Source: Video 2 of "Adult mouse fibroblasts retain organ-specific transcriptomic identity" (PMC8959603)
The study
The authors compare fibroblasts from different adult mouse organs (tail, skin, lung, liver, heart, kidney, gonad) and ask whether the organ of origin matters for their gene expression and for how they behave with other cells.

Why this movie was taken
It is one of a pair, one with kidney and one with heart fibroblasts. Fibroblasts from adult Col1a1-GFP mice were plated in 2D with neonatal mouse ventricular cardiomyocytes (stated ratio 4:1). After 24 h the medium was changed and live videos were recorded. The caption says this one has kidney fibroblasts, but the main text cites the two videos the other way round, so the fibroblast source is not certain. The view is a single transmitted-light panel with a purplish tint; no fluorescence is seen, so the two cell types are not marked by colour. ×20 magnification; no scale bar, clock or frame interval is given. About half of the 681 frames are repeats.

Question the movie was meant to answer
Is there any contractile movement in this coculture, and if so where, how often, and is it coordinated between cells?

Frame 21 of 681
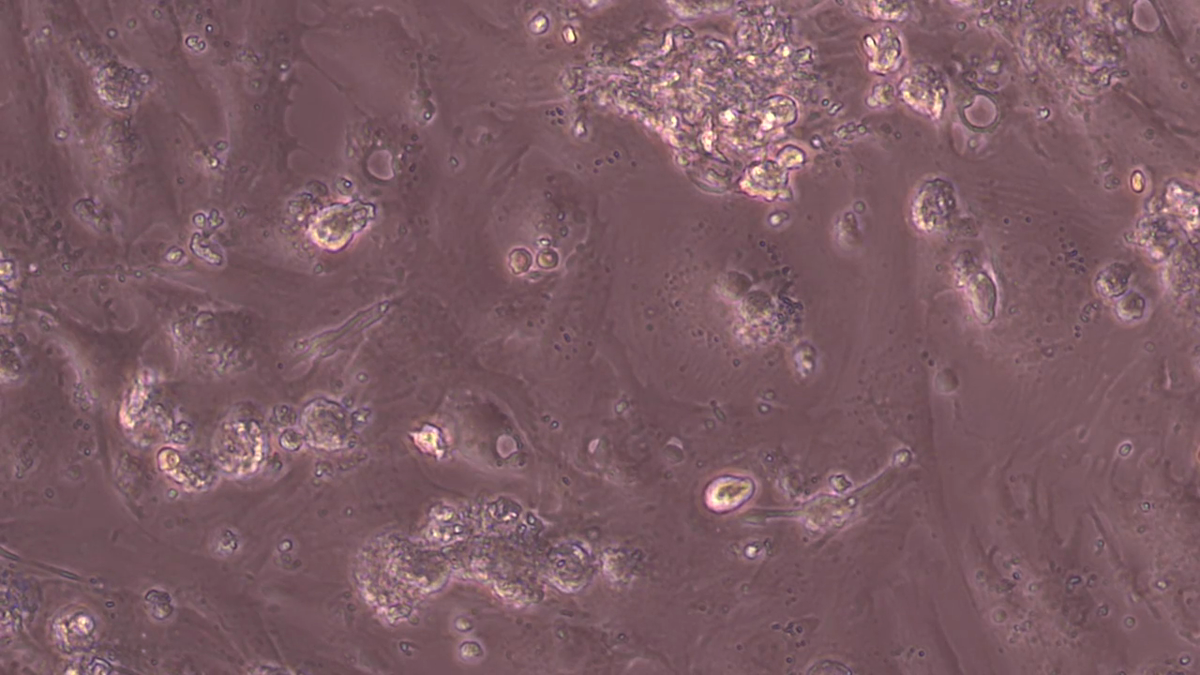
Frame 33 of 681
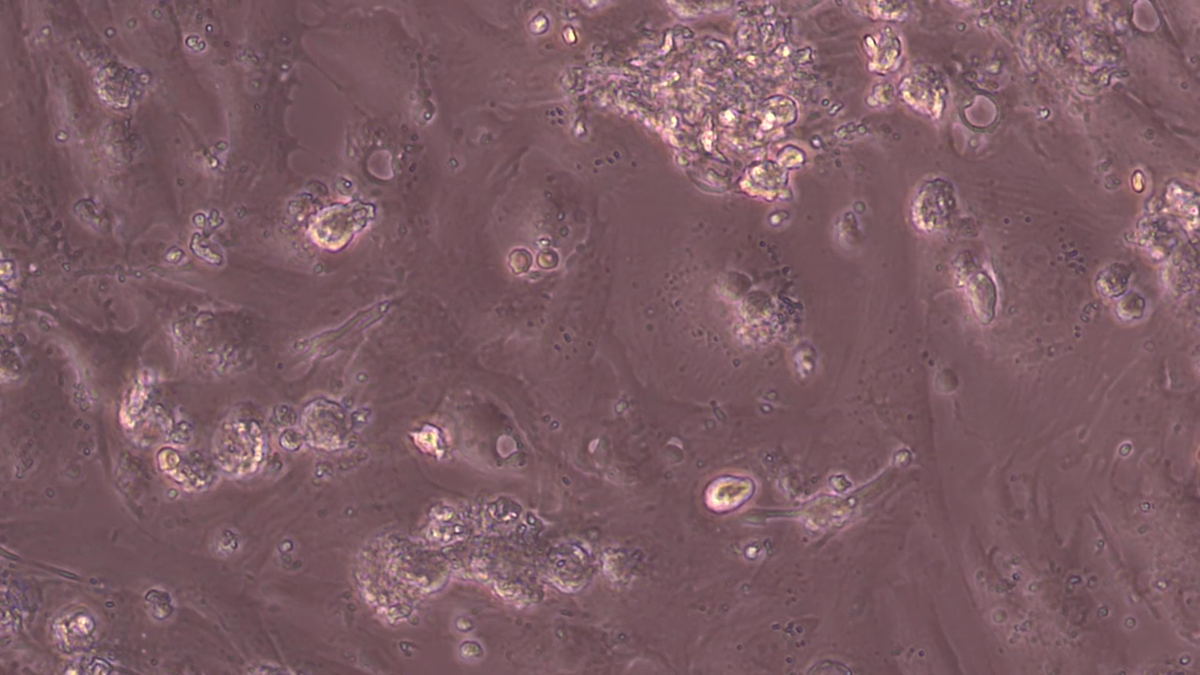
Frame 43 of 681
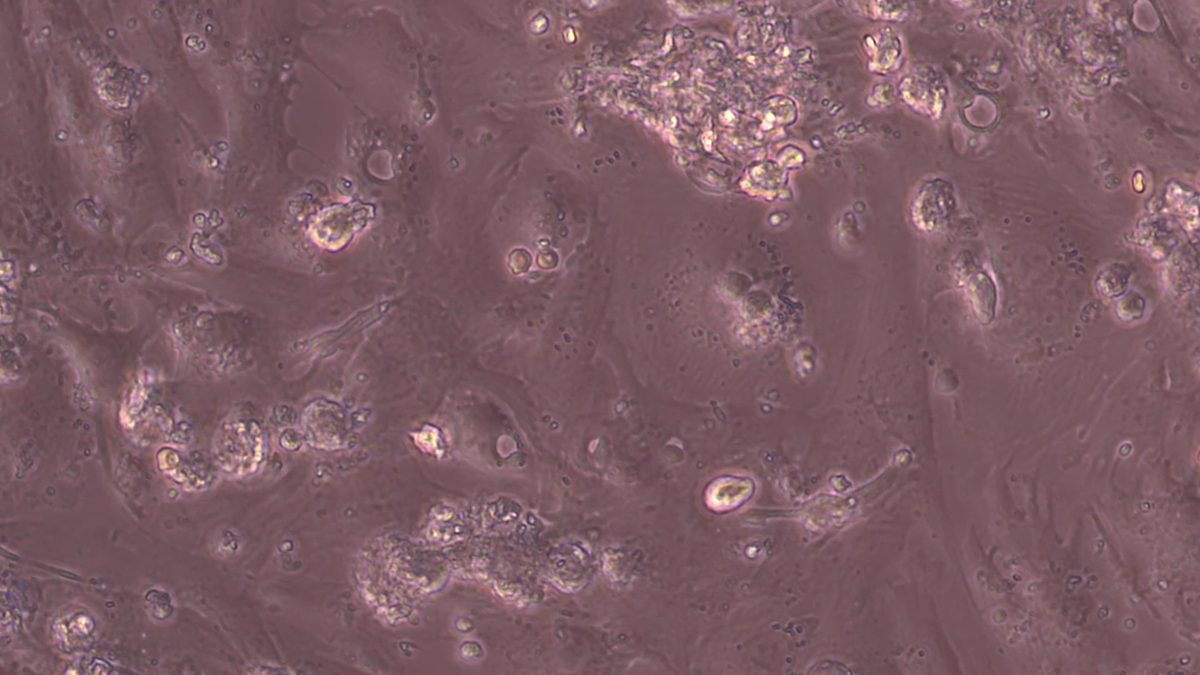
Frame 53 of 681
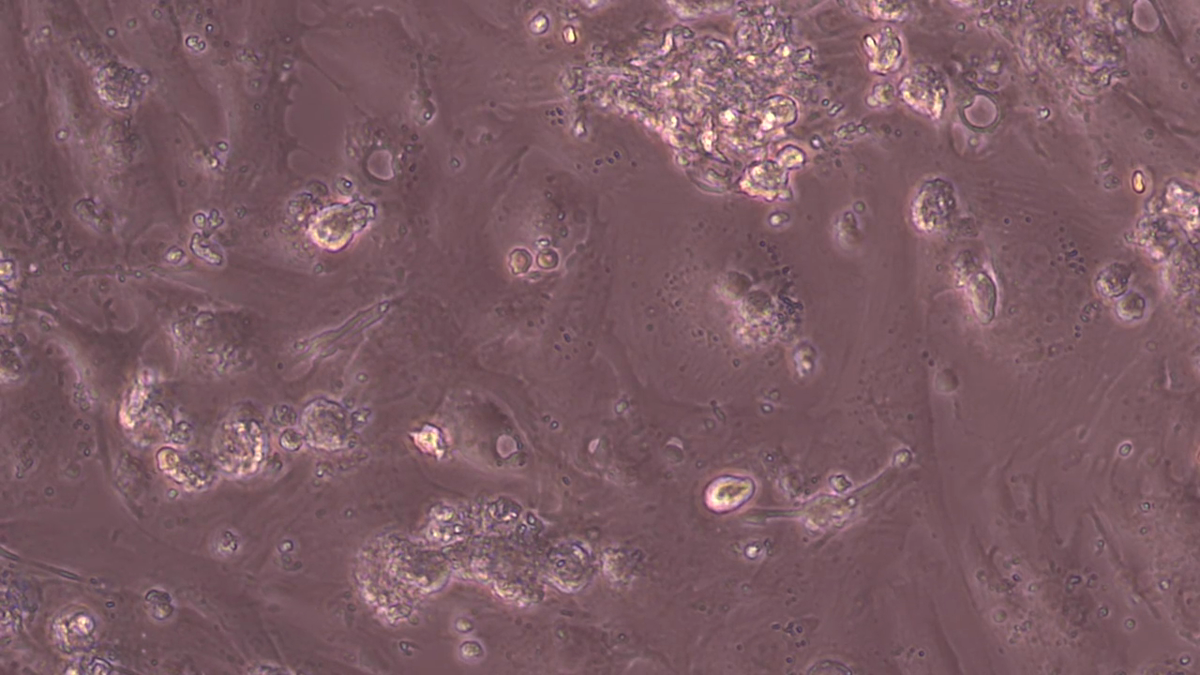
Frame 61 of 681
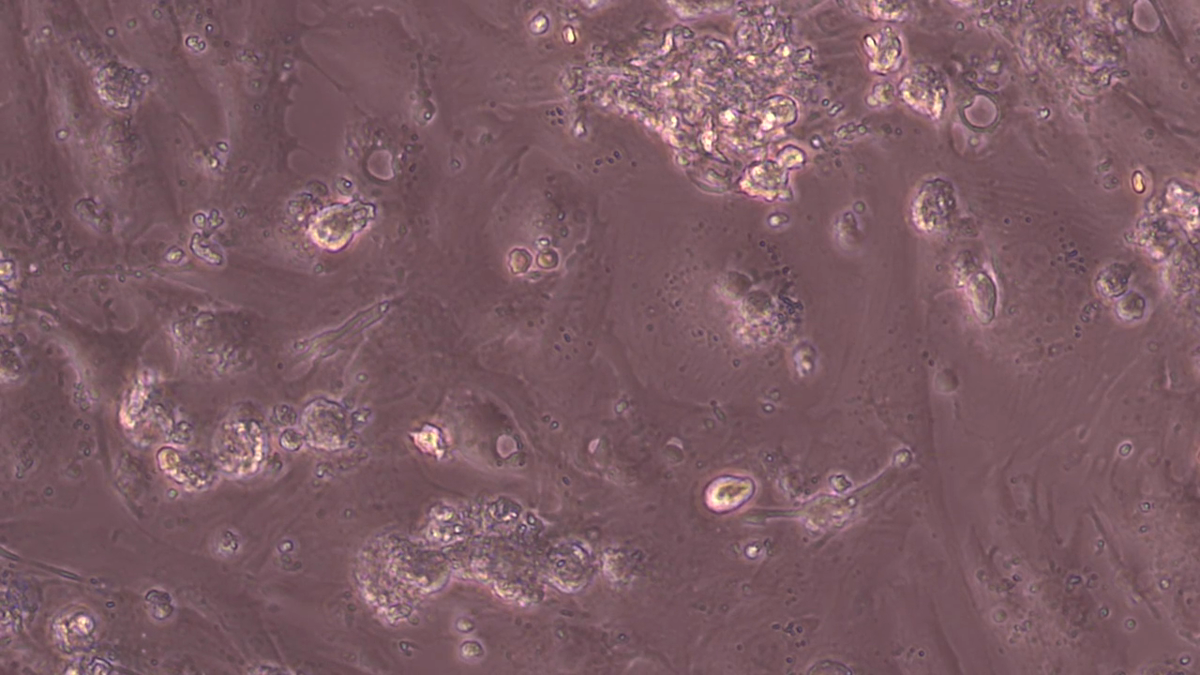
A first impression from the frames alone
One cell jerks alone, always toward the same end, without moving its neighbours. The notes record about 23 small, brief excursions toward the lower end with return, in an otherwise still layer. The rounded cell, the thin lines and the granules close by do not follow. Repeated one-way movement with return fits sporadic weak shortening better than random jostling. A viable but electrically and mechanically isolated cardiomyocyte is the leading guess. A loosely anchored cell tugged by a hidden contact underneath would look similar. The movement is near half a percent of cell length, too small to read from the contact sheets.

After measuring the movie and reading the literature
Isolated spots twitch out of step in coculture
In a heart-cell culture that looks almost still, one elongated cell is tugged about a quarter of a pixel in the same direction 23 times, but it stretches rather than shortens, and a nearby granule (and more weakly a distant clump) twitches on its own schedule.

What moves in a coculture said to have almost stopped contracting? Cell identity, calcium and myosin dependence cannot be tested here, so a cardiomyocyte origin is inference.

One elongated cell makes 23 brief excursions, 0.10-0.35 px against 0.033 px noise, each returning. Phase correlation finds all 23 in the same downward direction and no mean shift in random frames. Six control regions stay within 0.01 px, so stage, focus and compression are poor explanations. The count is threshold dependent: a stricter test keeps 13, a looser one 25.

The proposed shortening fails. The lower end moves further than the upper in 20/23 events by gradient fit and 23/23 by phase correlation. In quiet frames of the same cell, a planted rigid shift gives no difference, planted shortening gives the opposite sign in 23/23, and planted stretch from the lower end reproduces the observed sign. The visible body is therefore carried and slightly stretched, as if pulled from its lower right. The puller itself is not seen. The two methods disagree on how large the stretch is.

Nor is the cell alone. A blind scan finds a granule with 24 leftward tugs (24/24 confirmed by phase correlation) and a clump with only 5. Cell and granule coincide within one kept frame in 6 of 23 events, 4.85 expected (p=0.36). Granule and clump may be linked (2 of 5 in the same frame, p=0.03), so three independent foci are not claimed. Weak leftward jogs of the same cell are unresolved.

The same tracking in Video 1 finds widespread beats every 14 file frames and local units with their own rhythm; the averaged pulse shapes are similar, those in Video 2 several times smaller. The best reading is sparse cardiomyocyte twitches that do not drive the layer (about 80%), with the visible body passive (about 75% given that).

Figure 6c already plots a small non-zero beating rate with kidney fibroblasts, about 0.15 beats/s, and the text says contractility was almost completely impaired. Separate rhythms in uncoupled mouse cardiomyocytes are known (PMC8178324). What remains is a subpixel breakdown of one movie: residual motion at two clear foci and one weak one, and a mover that is stretched. Whether kidney fibroblasts uncouple, restrain or silence cardiomyocytes is untested. Calcium imaging with Col1a1-GFP and troponin, and a myosin inhibitor, would decide.

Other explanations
(1) The elongated body itself shortens, as first proposed (about 20%). For: motion is confined to it and the attached granular piece. Against: the ends separate, and the same measurement recovers planted shortening with the opposite sign in 23/23. Hidden thin attachments or out-of-plane motion could still make a contraction look like this.
(2) Random jostling of a loose cell (about 5%). Against: 23/23 one way with return. For: small free bodies jiggle in this field.
(3) Codec, focus or stage artefact (about 3%). Against: controls flat, two methods agree, planted motions recovered, quiet frames null.
(4) Fibroblast or myofibroblast pull (about 10%). For: no label excludes it. Against: pulse as brief as a Video 1 beat; fibroblast contraction is normally slower (established knowledge).

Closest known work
Nearest, opened in passages: PMC8178324. Isolated mouse primary cardiomyocytes beat separately, mean intervals 0.12-5.3 s, measured from displacement in video. Same: separate rhythms in uncoupled cells. Differs: no fibroblasts, no carried body.
PMC8959603 (source, opened): same movie and a residual culture rate, no per-cell tracking.
PMC3123623 (opened in passages): mouse cardiomyocytes linked through cardiac fibroblasts synchronise and sometimes lose synchrony. Differs: designed chip, embryonic cells.
PMC4736407 (not opened, abstract opening only): adult cardiac fibroblasts make stem-cell cardiomyocytes proarrhythmic.
Left as new: only the subpixel breakdown of residual motion in this one movie, and that one mover is stretched rather than shortening. Five searches found no report of that for kidney fibroblasts.

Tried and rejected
Drift, focus or codec as cause: controls flat, second method and quiet frames agree. Uniqueness of the cell: rejected by blind scan. Shortening of the visible body: opposite sign to planted shortening. Spurious stretch from a rigid shift: rejected, rigid control gives about zero. Synchrony of cell and granule: not detected. Independence of granule and clump: not shown, p=0.03-0.07 on 5 events. Second, leftward rhythm of the same cell: not established. The two methods disagree on the size of the stretch (0.057 vs 0.130 px). Absolute beat rate: not given, frame rate unknown. A check crashed and a check returned nothing; neither is used.

